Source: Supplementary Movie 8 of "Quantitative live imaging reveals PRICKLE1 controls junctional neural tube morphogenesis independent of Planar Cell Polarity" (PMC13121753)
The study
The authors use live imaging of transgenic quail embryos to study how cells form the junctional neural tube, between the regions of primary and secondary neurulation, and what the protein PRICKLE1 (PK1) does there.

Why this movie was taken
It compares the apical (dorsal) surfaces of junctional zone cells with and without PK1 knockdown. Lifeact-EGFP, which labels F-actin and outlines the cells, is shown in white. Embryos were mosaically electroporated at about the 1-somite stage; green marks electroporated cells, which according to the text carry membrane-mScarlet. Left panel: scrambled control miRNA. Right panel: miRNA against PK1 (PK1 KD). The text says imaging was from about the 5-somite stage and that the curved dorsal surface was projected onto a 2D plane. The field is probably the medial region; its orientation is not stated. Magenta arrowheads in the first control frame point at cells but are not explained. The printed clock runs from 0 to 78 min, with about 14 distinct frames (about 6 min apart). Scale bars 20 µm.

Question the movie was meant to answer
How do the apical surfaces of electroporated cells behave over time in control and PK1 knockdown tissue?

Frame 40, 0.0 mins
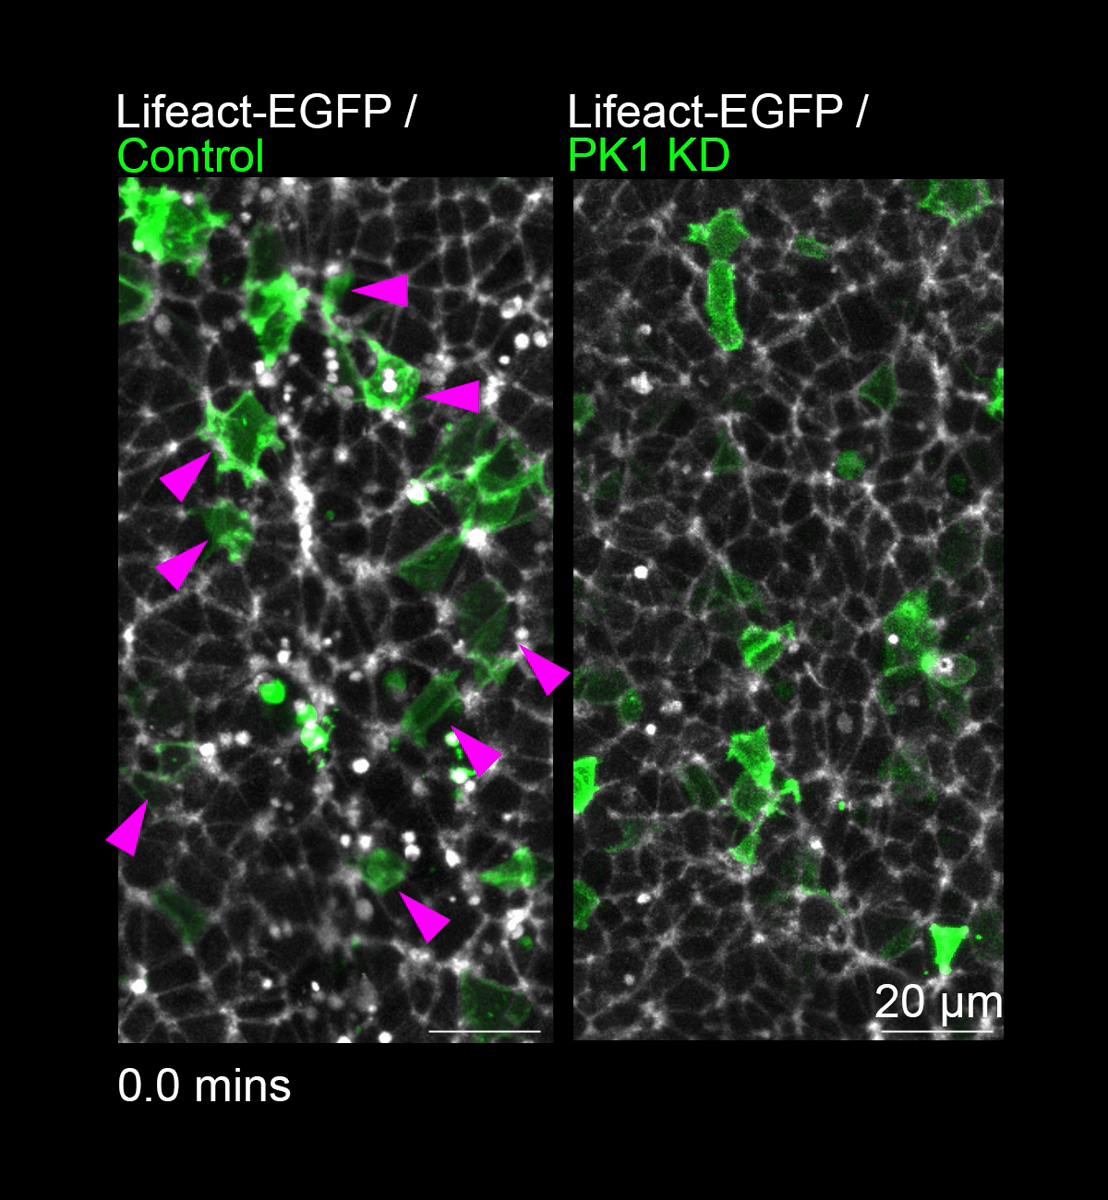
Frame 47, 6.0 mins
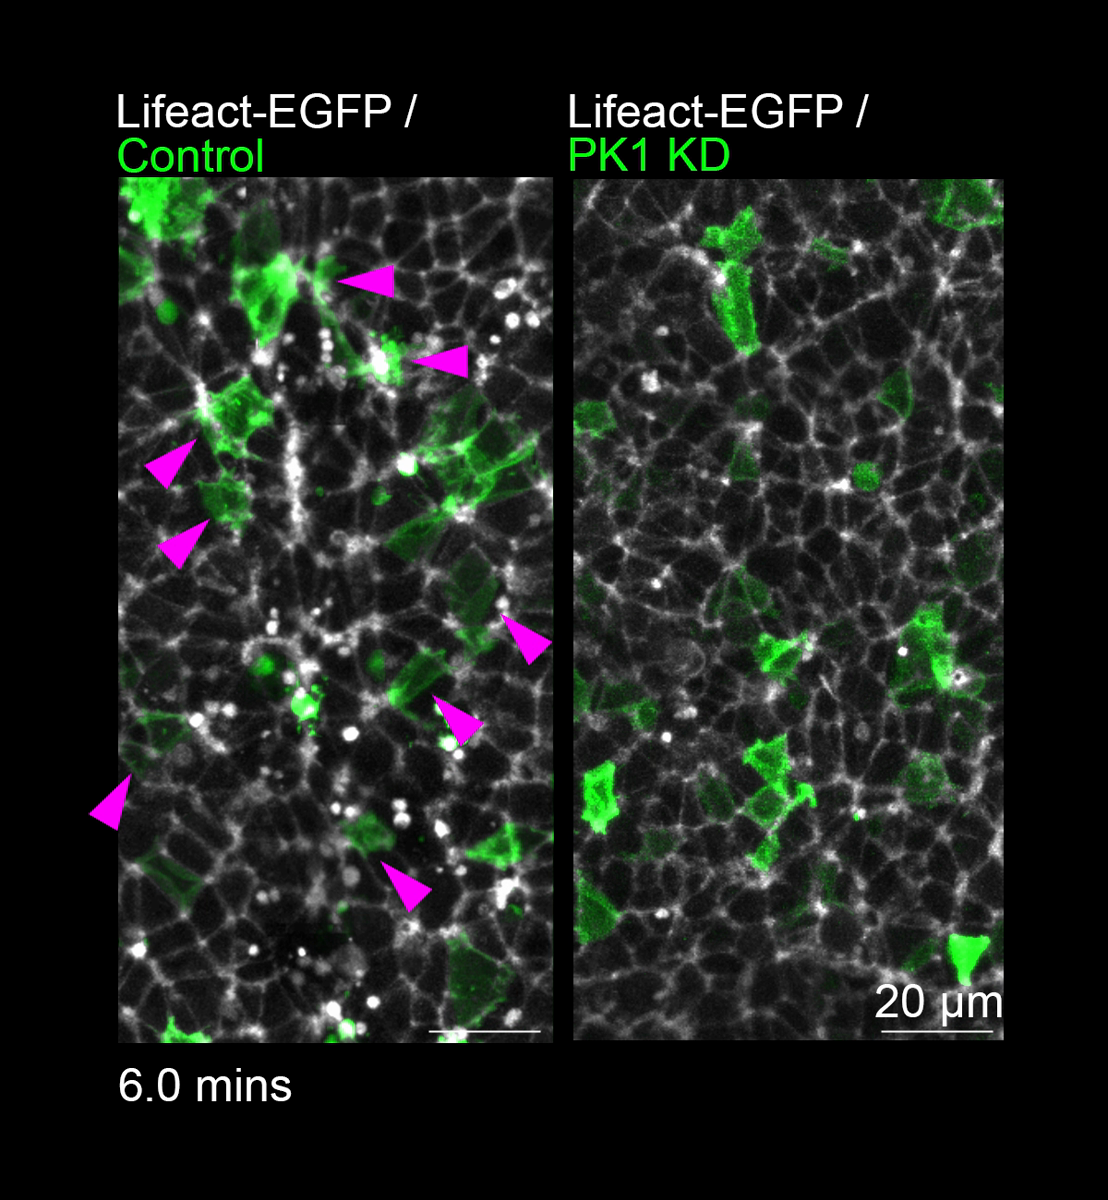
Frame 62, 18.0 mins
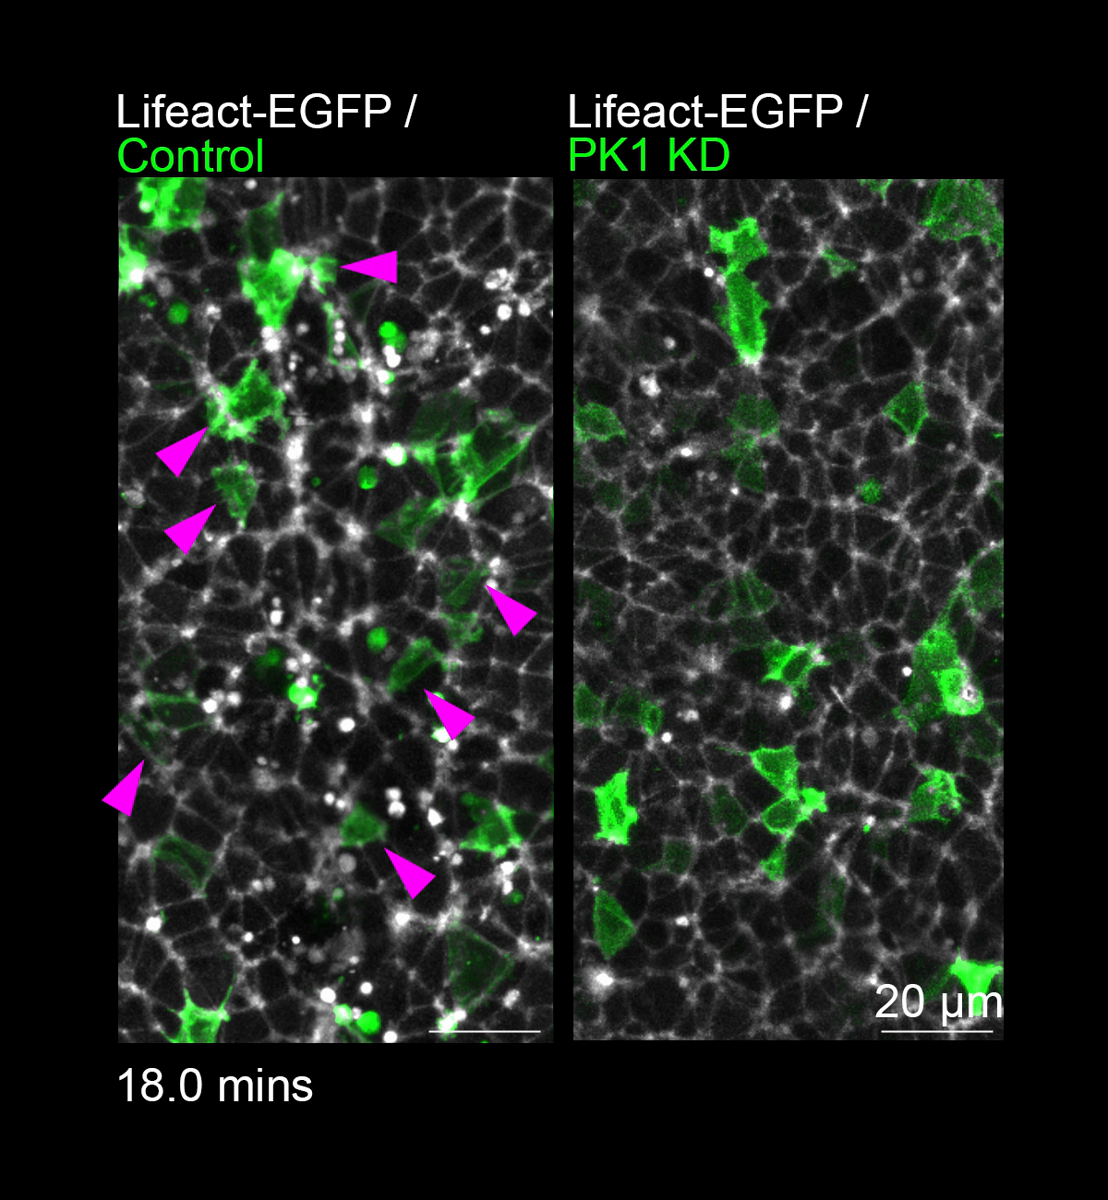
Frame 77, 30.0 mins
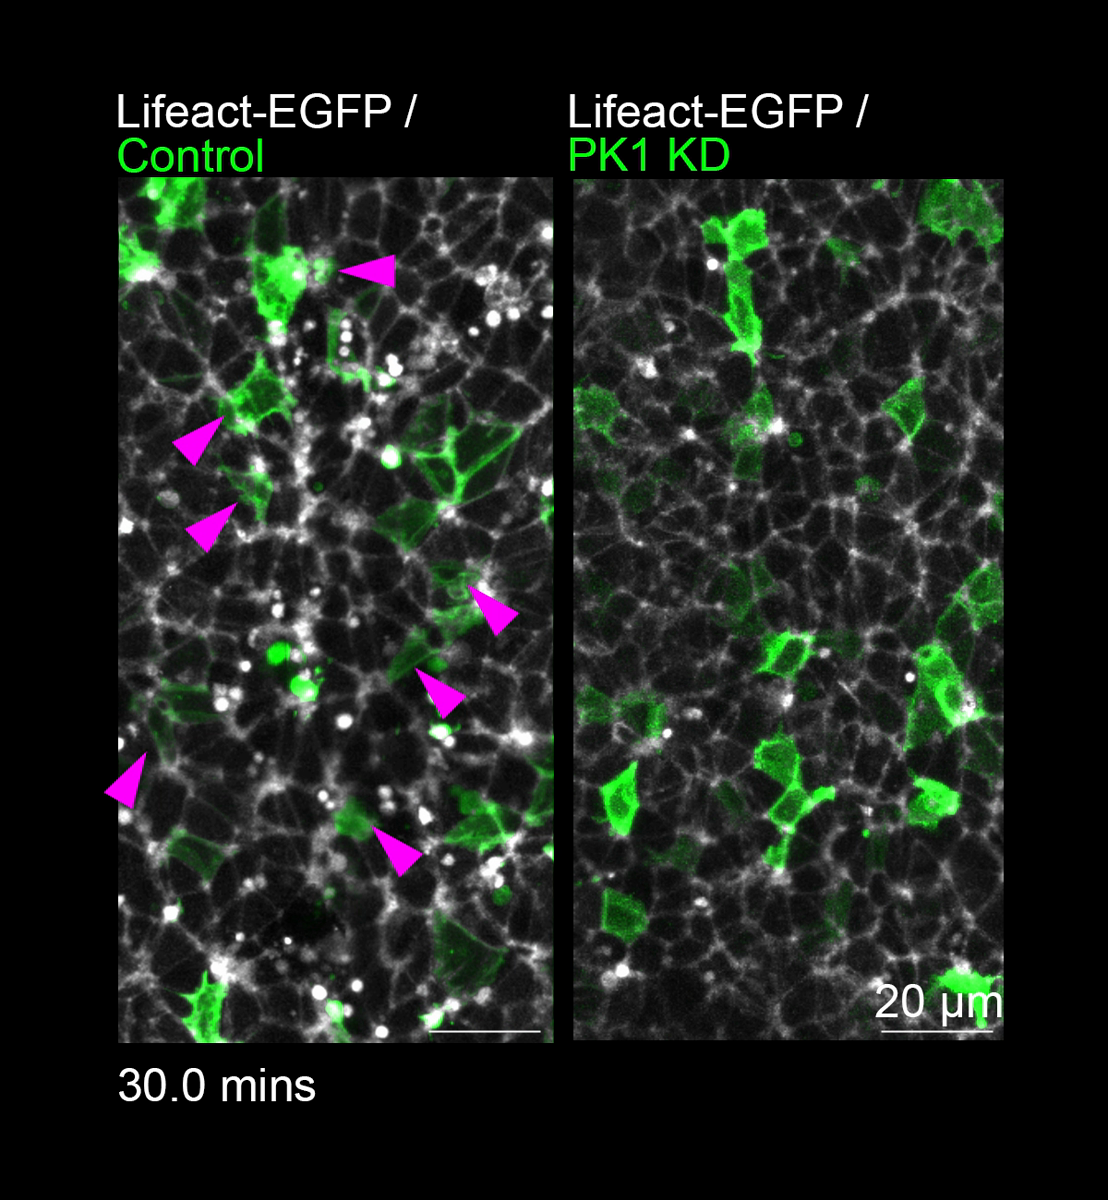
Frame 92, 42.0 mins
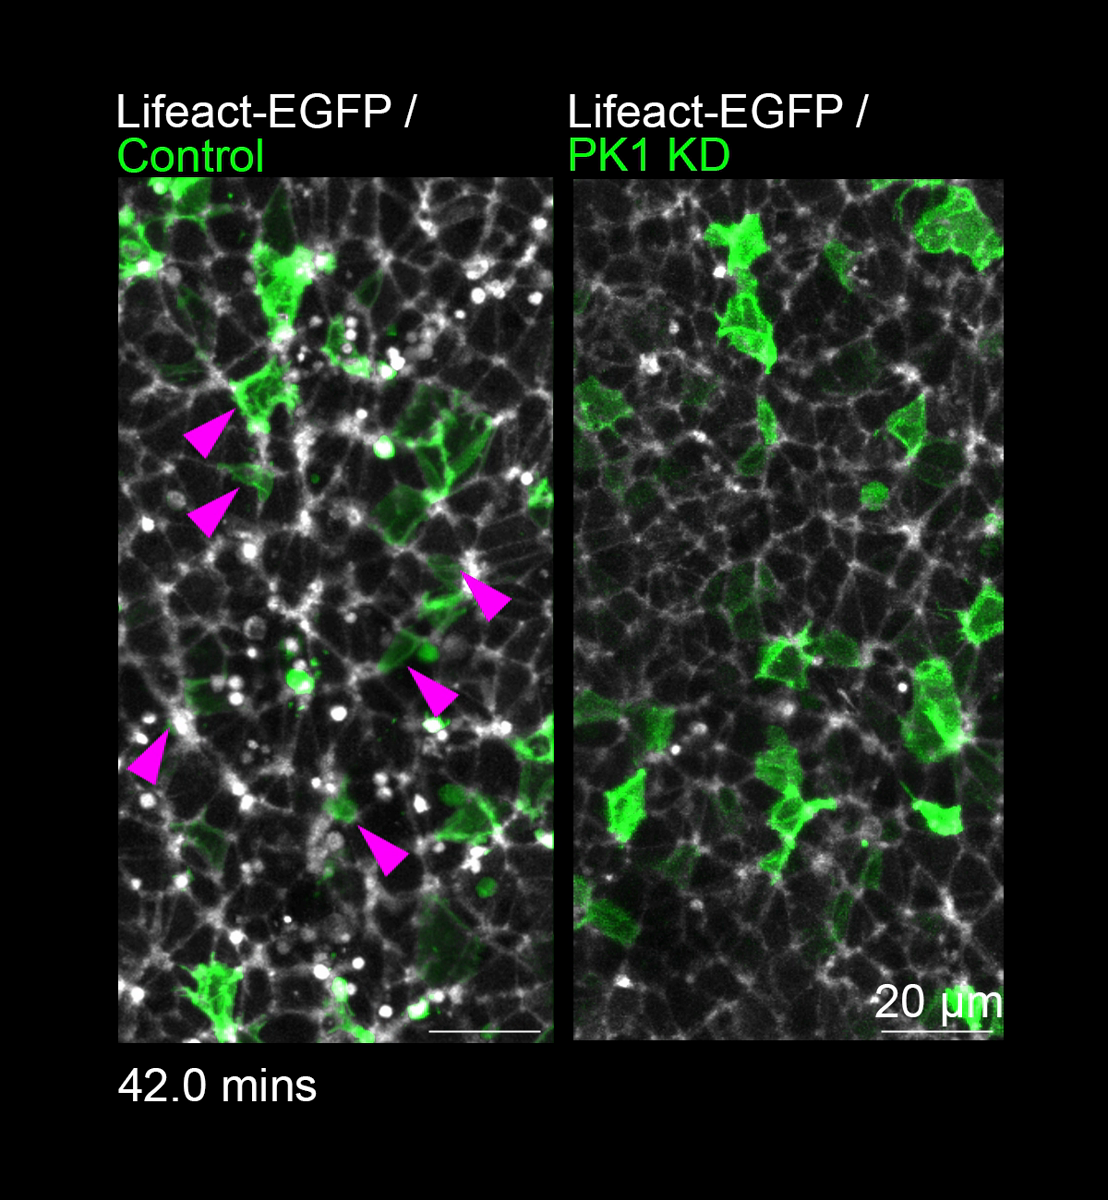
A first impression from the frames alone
Apex loss can end in a fast F-actin-rich collapse with membrane lobes. Two marked cells flanking the seam follow a similar sequence about 40 min apart: compact apex, intense F-actin, rounded membrane-labelled lobes, then a small string of bodies. For the second cell, slow loss of about a third of its area over 42 min precedes collapse within about 12 min. Other marked cells narrow without lobes, so there may be two exit modes. Inference: rising cortical tension may force blebs as junctions fail, or the apical tip may be cut off as in the apical abscission known from differentiating chick neural tube cells. Apoptotic extrusion remains a serious alternative.

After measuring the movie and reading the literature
Two cells bubble as they leave the surface
In one quail embryo, 2 of 8 marked control cells suddenly balled up into an actin-rich knot with membrane bubbles and left small bright bodies behind; the paper already plots the actin-rich shrinkage, and the movie cannot tell whether the bubbling cells moved inward alive, pinched off their tips or died.

First, what cannot be tested: the movie is a projection without nuclei, depth or a death marker, so the fate of these cells is unknown. The other movies opened do not resolve the event.

The event itself is real, in 2 of 8 marked control cells in one embryo; one more is ambiguous and five show no clear lobed collapse. The right-hand cell is a polygon at 0 min and, one sample later, a saturated F-actin knot with membrane lobes, which fade and leave bright bodies. Two beads already lay over it, so not every final body need be its own. The left-hand cell remains broad until 42 min, losing about a third of its footprint unevenly. At 48 min its local Lifeact signal more than doubles, above all 2,800 random control discs. Lobes follow, then a string of two bodies. Onsets are about 42 min apart.

Much of this is in the source paper. Fig. 3f,g shows rapid closure with about two-fold Lifeact accumulation in 40 cells. Supplementary Fig. 7c plots fully constricted control cells with Lifeact changes from slightly negative to about +400%. Fig. 4b ends with a small residual reporter body. I found no discussion of lobes or leftover bodies in the text passages and figures opened.

Two exit modes are not supported. The marked cell below the left-hand one narrows without lobes, but labelled material is still there and larger at 72-78 min. The spread of actin change in the authors' plot also shows no evident split into two classes.

For these two cells I favour living ingression with a blebbing apex, about 0.6: the kinetics match the authors' ingressing cells, and they report few caspase-3-positive cells in this region. Death is a serious rival, about 0.3, because fast multilobed fragmentation is typical of it and the caspase evidence is not cell-specific. Evidence that cuts against a simple ingression reading includes an unlabelled burst-to-bead cell in the knockdown panel, although that cell may be wild type; a similar unlabelled burst occurs in the control.

The nearest precedent opened is apical abscission, where newborn chick neurons shed an apical particle (PMC5653239). Here the apices are broad and several-lobed, and no scission is seen. Bright spots rise in the control field and not in the knockdown field, but with one field each and unequal brightness that is only a lead. What remains new is narrow: lobes and bright bodies at the end of two collapses. Tension, scission and survival are inference.

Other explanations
1. Apoptotic fragmentation or extrusion, about 0.3. For: multilobed within one 6 min step, scattered green dots, lasting bodies, debris across the field. Against: the authors' caspase statement, which is population-level and does not test these 2 cells.
2. Pre-existing surface debris, about 0.05 as a full account. R had two beads over it at 0 min and similar debris stays unchanged elsewhere, so some of R's final bodies may not come from R. L had no knot before 48 min.
3. Projection or focus artefact, about 0.05. Neighbours remain sharp and the change lasts several time points.

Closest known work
PMC13121753 (source, opened): the same actin-rich collapse; lobes and residual bodies are not discussed in the parts read, though Fig. 4b shows a small residual body.
PMC5653239 (opened by keyword): newborn chick neurons detach by actomyosin-dependent apical abscission, leaving an abscised apical particle (19/61 control cells in 4 h in one assay). Same: apical tip fragment at exit in chick neural tissue. Different: slender neuronal processes, Neurog2-driven; here broad apices with several lobes, no scission seen.
PMC10171865 (opened by keyword): ratchet-like apical constriction and ingression in mouse gastrulation; passages returned do not describe shed lobes.
PMC7252506 (abstract only): apical abscission in chick neurons. PMC10753850 (abstract only): blebs as vesicles in cancer.
Left as new: the lobes and bright bodies at the end of 2 marked collapses in the junctional zone.

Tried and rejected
Two exit modes: not supported; 2 of 8 clear, the lobe-free comparison persists, and Supplementary Fig. 7c shows a broad spread of actin change rather than two evident groups. Area tracking after the collapse: rejected, saturated pixels and arrowheads break the mask; replaced by hand-placed discs. Bead counts as proof of shedding: rejected, n = 1 field each. KD panel as a clean negative: rejected, one burst there in an unlabelled cell. Arrow-centred montage: useful for arrowhead timing, poor for cells at its edges. Checks gave no usable output; a check could not be shown.

